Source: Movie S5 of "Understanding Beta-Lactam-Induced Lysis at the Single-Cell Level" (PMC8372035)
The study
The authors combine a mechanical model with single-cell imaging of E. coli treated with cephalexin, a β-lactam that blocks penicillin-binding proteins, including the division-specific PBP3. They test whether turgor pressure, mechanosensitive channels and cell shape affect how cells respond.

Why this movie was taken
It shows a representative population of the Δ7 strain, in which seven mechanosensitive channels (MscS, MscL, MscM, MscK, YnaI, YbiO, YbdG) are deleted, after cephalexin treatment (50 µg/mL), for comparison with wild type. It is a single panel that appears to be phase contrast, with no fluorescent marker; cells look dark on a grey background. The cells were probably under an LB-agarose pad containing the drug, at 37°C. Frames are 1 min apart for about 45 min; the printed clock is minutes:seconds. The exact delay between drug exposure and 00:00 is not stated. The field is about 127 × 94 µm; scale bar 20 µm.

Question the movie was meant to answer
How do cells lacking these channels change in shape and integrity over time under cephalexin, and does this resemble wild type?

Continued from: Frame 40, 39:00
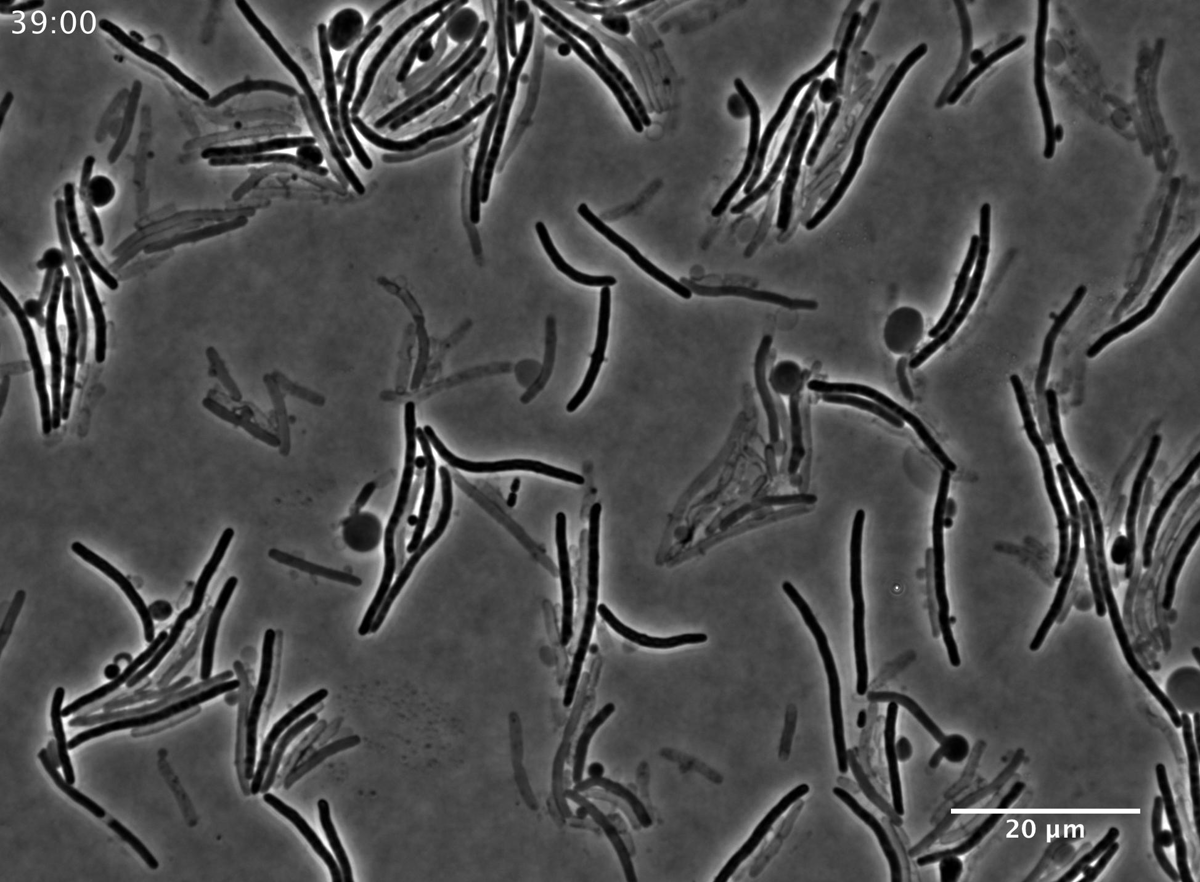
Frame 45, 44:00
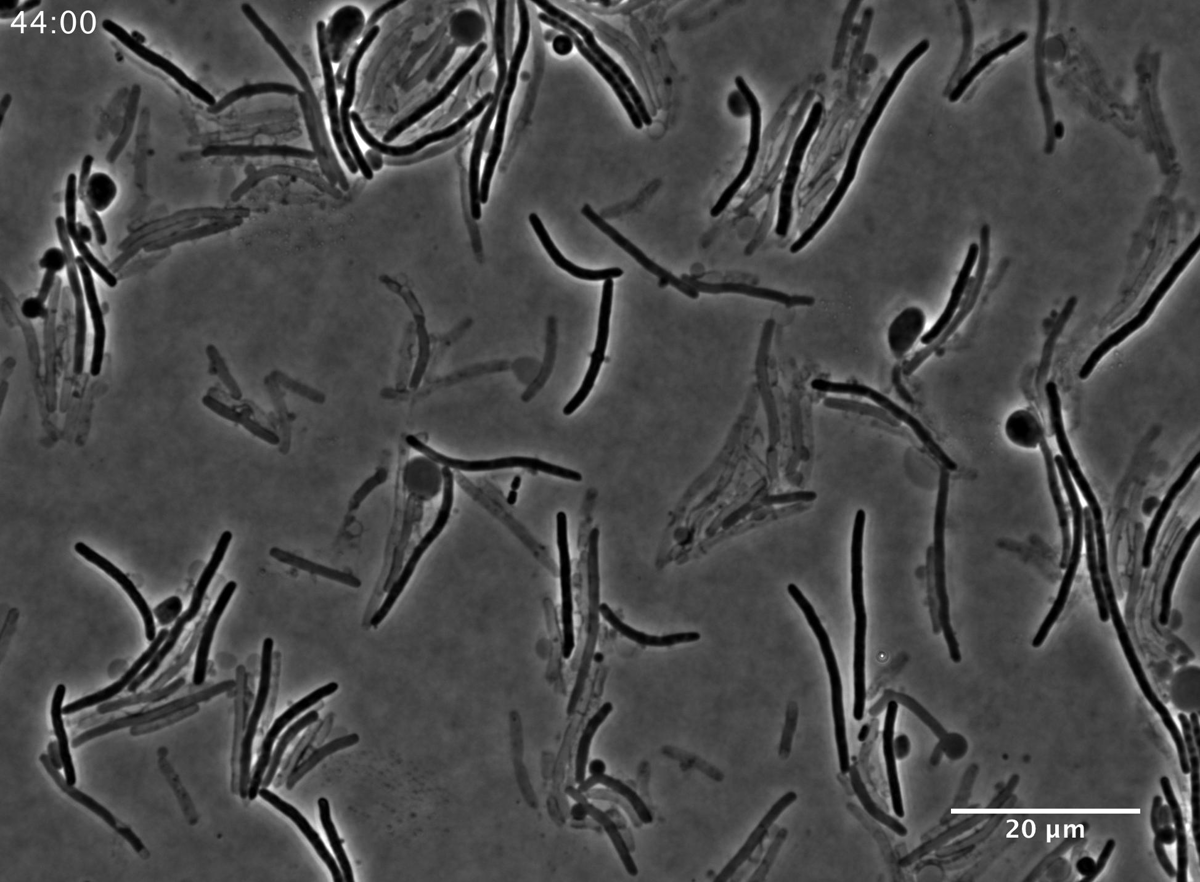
Lysis is still emptying whole groups, but closely packed cells often fail in turn. In one crowded cluster, the outermost rod pales by 40:00, others follow by 41:00, and a central rod holds until 42:00 and is empty by 43:00. Two small bulges stay dense there throughout, so sealed membrane sacs coexist with emptied neighbours.

The large sac that had outlived its rod is gone by 40:00. A new bulge appears in the adjacent bundle, and the long rod beside it empties by 41:00. The rod whose contents had split by a pale gap fades gradually through 42:00, withdrawing from one pole, so cytoplasm can also leave slowly through a small leak.

In another bundle, a rod balloons between 39:00 and 40:00 as its end pulls back; the bulge then enlarges from about 3 to 4 µm by 44:00, still dense while its rod fades. This again fits turgor moving cytoplasm through a wall gap. Persistence gives no protection: a dense bulge nearby holds through 43:00 and has burst, with its rod, by 44:00. A rod carrying several small bumps until 43:00 also empties by 44:00.

Growth stays uneven: some survivors lengthen 8–19%, others barely, perhaps because their envelopes leak. Δ7 cells thus elongate, bulge and lyse, but resemblance to wild type needs a matched movie.

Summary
Each rod balances turgor against a peptidoglycan wall that it must cut and rebuild to grow. Cephalexin blocks PBP3, the septal synthase, while side-wall growth by PBP2 and MreB probably continues. One isolated rod lengthens from about 7 µm at 00:00 to 22 µm at 44:00, and measurable survivors double roughly every 25–30 minutes until about 34:00; growth then becomes uneven and several rods stall. I saw no clear divisions; a pale gap that resembled one at 39:00 was a rod losing its contents.

Lysis begins as isolated events, the first between 01:00 and 02:00. Tiny flank bumps near midcell precede lysis from 07:00. By 24:00, several cells in different clusters carry dark bulges, probably membrane pushed by turgor through wall gaps. Some burst within a minute, while others last ten minutes or more. As large bulges fill, the rods feeding them can shorten, consistent with falling wall tension and cytoplasm moving into the sac. The area of dense cells peaks near 27:00; clusters then empty together or in sequence, and by 44:00 that area has fallen by about a third. Ghosts are widespread, and the survivors are long filaments, some still growing and others nearly stalled.

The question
The movie partly answers it. Δ7 cells elongate without clear division (00:00 to 44:00), many bulge (24:00, 34:00, 44:00), and they lose their contents abruptly and asynchronously, a few more gradually. Some pale with no balloon visible at one-minute sampling. The seven channels are therefore not required for elongation, bulging or lysis, and losing them does not make every cell fail at once; dense sacs persist without them.

The sequence matches other work on wild-type cells under cephalexin, which stop dividing, elongate, bulge and lyse [PMC7082316]. The same study's wild-type movie (Movie S1) also shows filaments, round dark bulges beside dense rods, and scattered ghosts. There the area of dense cells peaks near 58 minutes, not 27, but that movie begins with clearly shorter cells and neither states its exposure time. The clocks therefore cannot be aligned, and this comparison cannot show whether lysis time, bulge lifetime or lysed fraction differs.

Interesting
1. Several dense sacs persist from 34:00 to 44:00 in two crowded clusters. Their membranes may be sealed and still energised, with water entry limited once turgor falls. I am confident they persist, but unsure why. A membrane-potential dye, a small-molecule leakage dye and osmotic shifts would test this.

2. Touching cells often empty together or in turn: in one small group crossed by a long rod, the three remaining dense cells empty one per minute, at 28:00, 29:00 and 30:00. Shared ancestry, unfinished septa or disturbance by a bursting neighbour could explain it; confidence is moderate. Lineage tracking, photobleaching across septa, and lysis times compared between unrelated touching cells and separated sisters would discriminate.

3. Tiny dense bodies beside the central bundle stay dark and scarcely grow throughout. They may be minicells or dormant fragments, spared because they do not expand their walls. Confidence is low. DNA staining and fluorescent D-amino acid labelling would show whether they contain chromosomes or build wall.

